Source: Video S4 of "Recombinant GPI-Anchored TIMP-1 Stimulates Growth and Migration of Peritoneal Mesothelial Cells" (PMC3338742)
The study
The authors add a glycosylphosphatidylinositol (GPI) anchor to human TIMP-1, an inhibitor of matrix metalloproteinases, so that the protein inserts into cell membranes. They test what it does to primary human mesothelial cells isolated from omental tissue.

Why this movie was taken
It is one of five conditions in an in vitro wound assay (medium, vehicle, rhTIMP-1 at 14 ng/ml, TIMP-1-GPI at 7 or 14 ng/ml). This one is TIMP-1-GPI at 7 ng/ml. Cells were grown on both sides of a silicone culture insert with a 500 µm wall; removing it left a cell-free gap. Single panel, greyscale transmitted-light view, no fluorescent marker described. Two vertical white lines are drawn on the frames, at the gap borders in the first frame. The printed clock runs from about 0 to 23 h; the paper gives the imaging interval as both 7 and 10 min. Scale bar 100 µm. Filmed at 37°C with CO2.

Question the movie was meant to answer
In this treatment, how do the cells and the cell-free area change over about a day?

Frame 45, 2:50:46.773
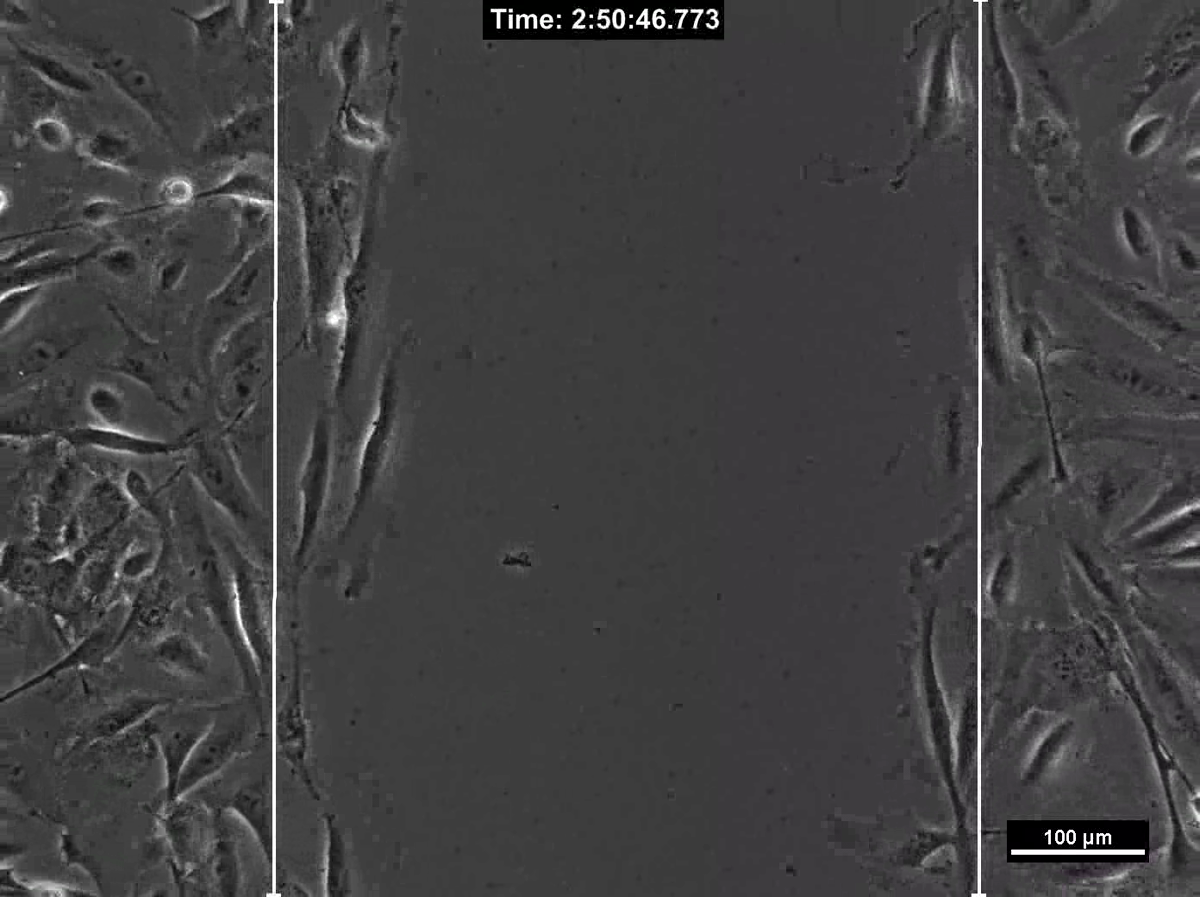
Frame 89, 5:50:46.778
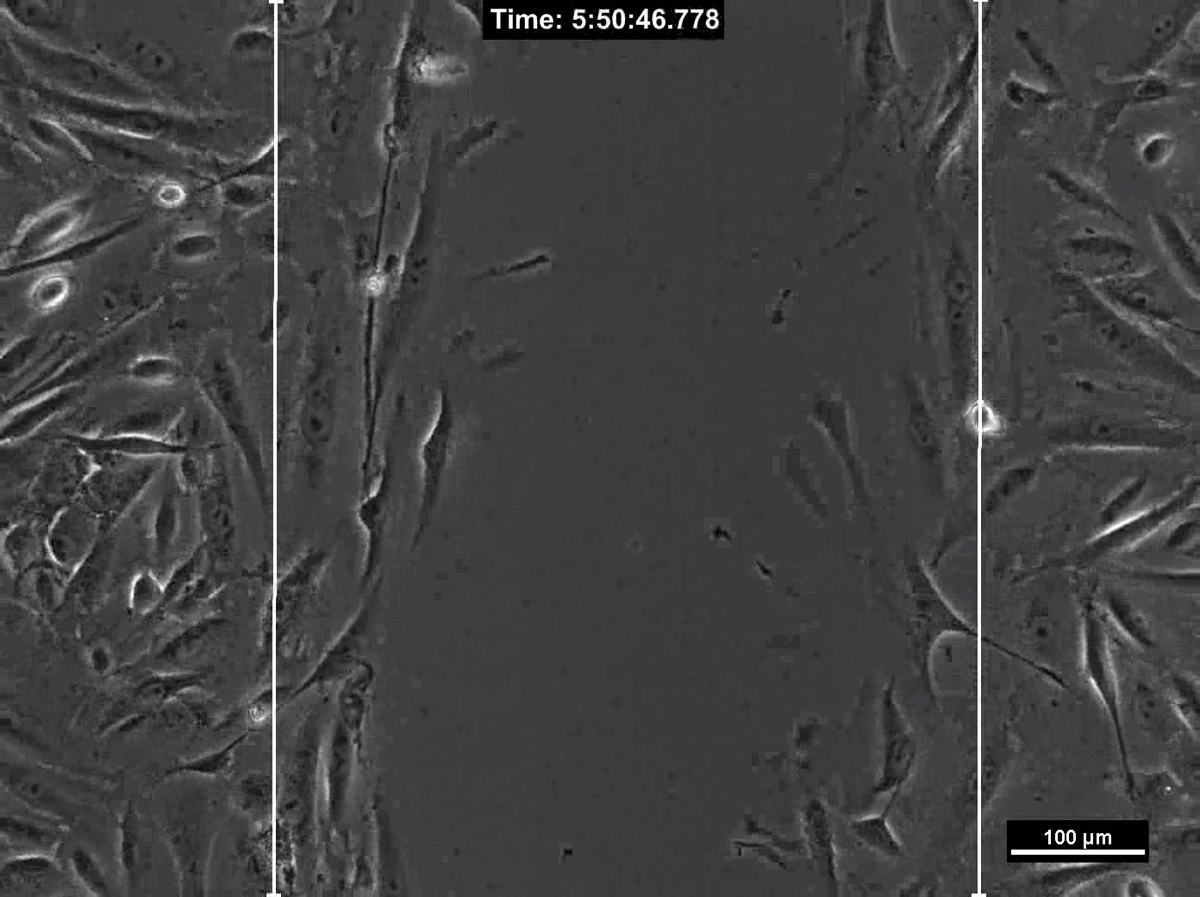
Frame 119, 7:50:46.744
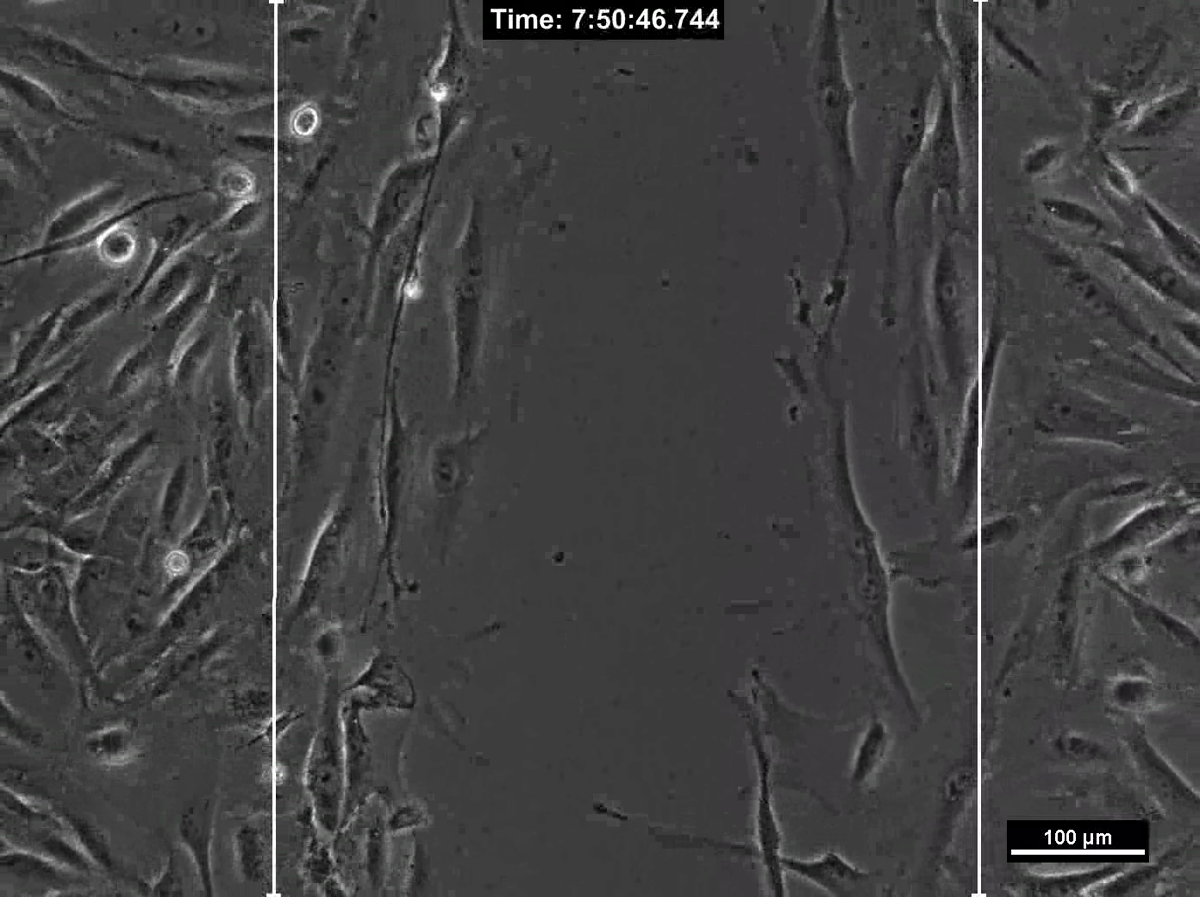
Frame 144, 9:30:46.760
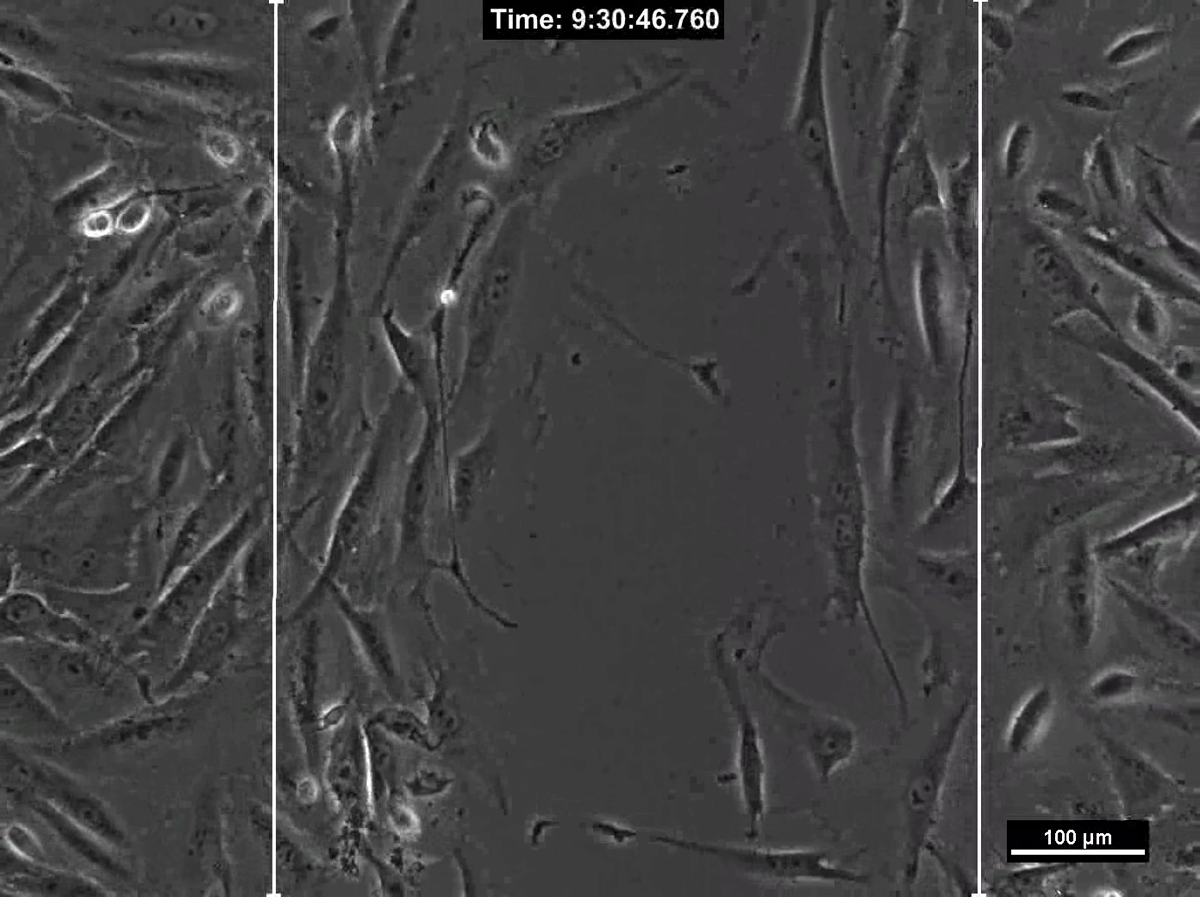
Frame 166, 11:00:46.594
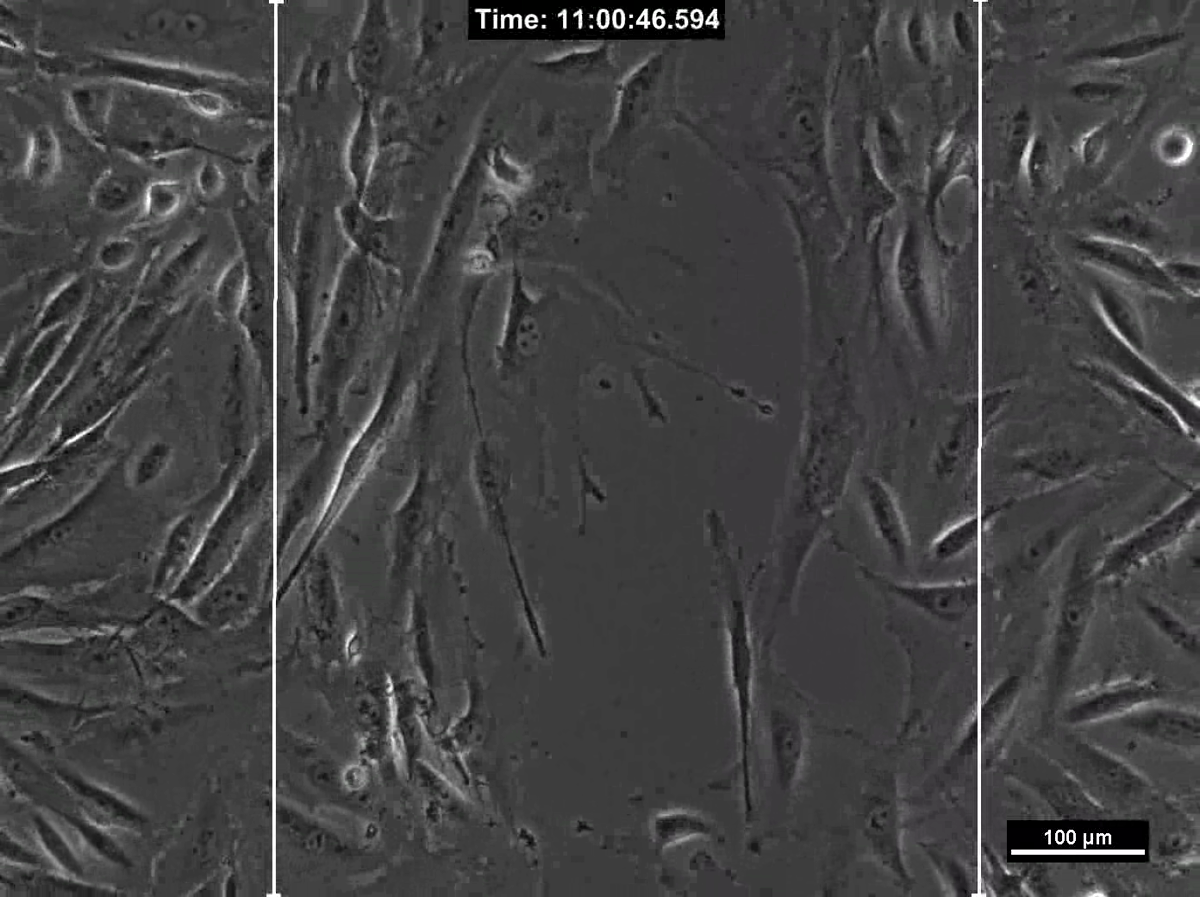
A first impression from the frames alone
The first 'division' follows about 5 h of rounding, far longer than ordinary mitosis. In the sampled close-ups a single bright, round cell can be followed from about 4:30 to 9:10, drifting slowly toward the border. It is two touching bright bodies at 9:30 and 9:40. The notes count this as the first convincing division. Unperturbed mitotic rounding in cultured human cells usually lasts about an hour, so 5 h is hard to reconcile with normal mitosis. The cell may have been held in mitosis, may have divided while already poorly attached, or may never have divided, with a neighbour rounding up beside it. If this event is dropped, the earliest convincing division moves to about 13:30, well after both fronts set off. That strengthens the case for migration. Delayed mitosis is the more interesting possibility, because the other probable divisions rounded for much shorter times (about 50 min for the one at 15:00).

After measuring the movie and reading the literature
Apparent late division is two neighbouring cells touching
One cell that stayed round and bright for about six hours did not divide: a long thin neighbour lying against it appears to have pulled in its tail and balled up beside it within ten minutes, which in sparse frames looked like a delayed division.

Not testable first: the round cell's cell-cycle state (no DNA marker), and the step between 9:20 and 9:30, which was not imaged. This concerns one event.

The first reader saw a bright round cell behind the left wound edge from about 4:30 to 9:10, then two touching bright bodies at 9:30, and asked whether this was a mitosis delayed by five hours.

The description is confirmed. The file contains 139 time points ten minutes apart. At each of them the same cell can be followed, from the left margin near 3:30, drifting 103 um between 4:40 and 9:20.

The division is not supported. For hours a long dark neighbour lies against the round cell, its body sliding in from the lower left. Between 9:20 and 9:30 its left half disappears: dark pixels fall from 245-353 to zero, while its right end persists. In the same interval a small bright ball appears beside the round cell. It grows from 7.8 to 11.9 um radius in 40 min and becomes a separate flat cell by 10:30. The round cell does not change size across the event (10.4 to 10.3 um), remains ringed to 10:50, turns teardrop-shaped, rounds again from 12:40 to 14:50 and is still one cell near 16:50.

The same size measurement detects the 13:30 division (14.1 um to 10.2 and 7.6). In the 15:00 division one daughter was fitted poorly, so one of two controls is clear. Both true divisions followed were round for only 10-40 min. Against my reading, the round cell shrinks slowly from about 12 um before the event and dips to 8.2 um at 10:20 before recovering to 11.9.

A process-bearing cell at the right border rounds and respreads without dividing between 5:40 and 6:50. Cells round for hours were seen by eye in four of four other movies, controls included, so long rounding is not peculiar to TIMP-1-GPI; I make no claim about frequencies.

The reader listed a neighbour rounding up as one possibility, and that one fits. Dropping this event is justified. Whether 13:30 is then the first division was not established: only three earlier bright bodies were checked. One division in one field says little about migration versus proliferation.

The source paper does not mention it; Fig. 5 shows 0 and 20 h and Fig. 4 is a bulk assay. The nearest opened paper, PMC10165398, already describes interphase rounding that resembles mitotic rounding. Nothing new remains beyond correcting this event. Prolonged mitosis with slippage stays possible but unlikely.

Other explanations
1. Delayed mitosis ending in division at 9:30 (the reader's headline): about 3%. For: two touching bright bodies; gradual shrinkage around the event. Against: no furrow or elongation at 9:20, no size step, simultaneous loss of the neighbour's left half, later history of the original.
2. The spindle neighbour itself rounded for mitosis: about 2%. For: fast rounding, slightly two-lobed ball at 9:30. Against: it flattens into one cell by 10:30 with no second daughter seen.
3. Original held in mitosis, then slipped out undivided: about 3%; compatible with the main reading of 9:30. For: hours of roundness, then less round without dividing. Against: 22 um/h movement, changing oval outline, re-rounding at 12:40, and long-round cells in 4 of 4 other movies. Cannot be tested without a DNA marker.
4. Poorly attached or dying: dying is unlikely, as it moves and changes shape to about 16:50; weak adhesion is possible and untested.
5. Track swap or respreading between samples: not seen at any 10-min point.
6. Repeated or spliced frames: repeats exist but do not make the event.

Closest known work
PMC10165398 (opened in passages), nearest: interphase HeLa cells round actively after partial loss of adhesion, superficially like mitotic rounding. Same: rounding outside mitosis. Differs: enzyme-induced, not spontaneous in mesothelial cells.
PMC6414815 (opened in passages): phase-contrast mitosis tracking; mean mitosis 51 min in MIA PaCa-2 control; 'no division' is a listed fate of detected cells. Same cue and same need to track fate; no retracting neighbour.
PMC10551030 (opened in passages): label-free annotation in which rounded doublets count as late mitosis; chromosomes are not resolved here.
PMC3338742 (source, opened): does not treat it.
Left as new: nothing biological, only the correction of this one event.

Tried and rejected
Threshold-and-fill segmentation merged touching halos and failed 8:50-10:30; used for coarse position only. Simple ring fits failed or merged at 8:40, 9:00, 9:20, 9:30 and 9:40 and were replaced by closed-contour fits, overlaid and inspected. My earlier argument that daughters should be equal was dropped: the 13:30 control daughters are unequal. Two cross-movie detectors returned nothing; threshold 35 linked texture and was rejected; threshold 75 was kept only for finding examples. A check of three earlier bright bodies found 0 of 3 dividing in the windows viewed; not an exhaustive search.

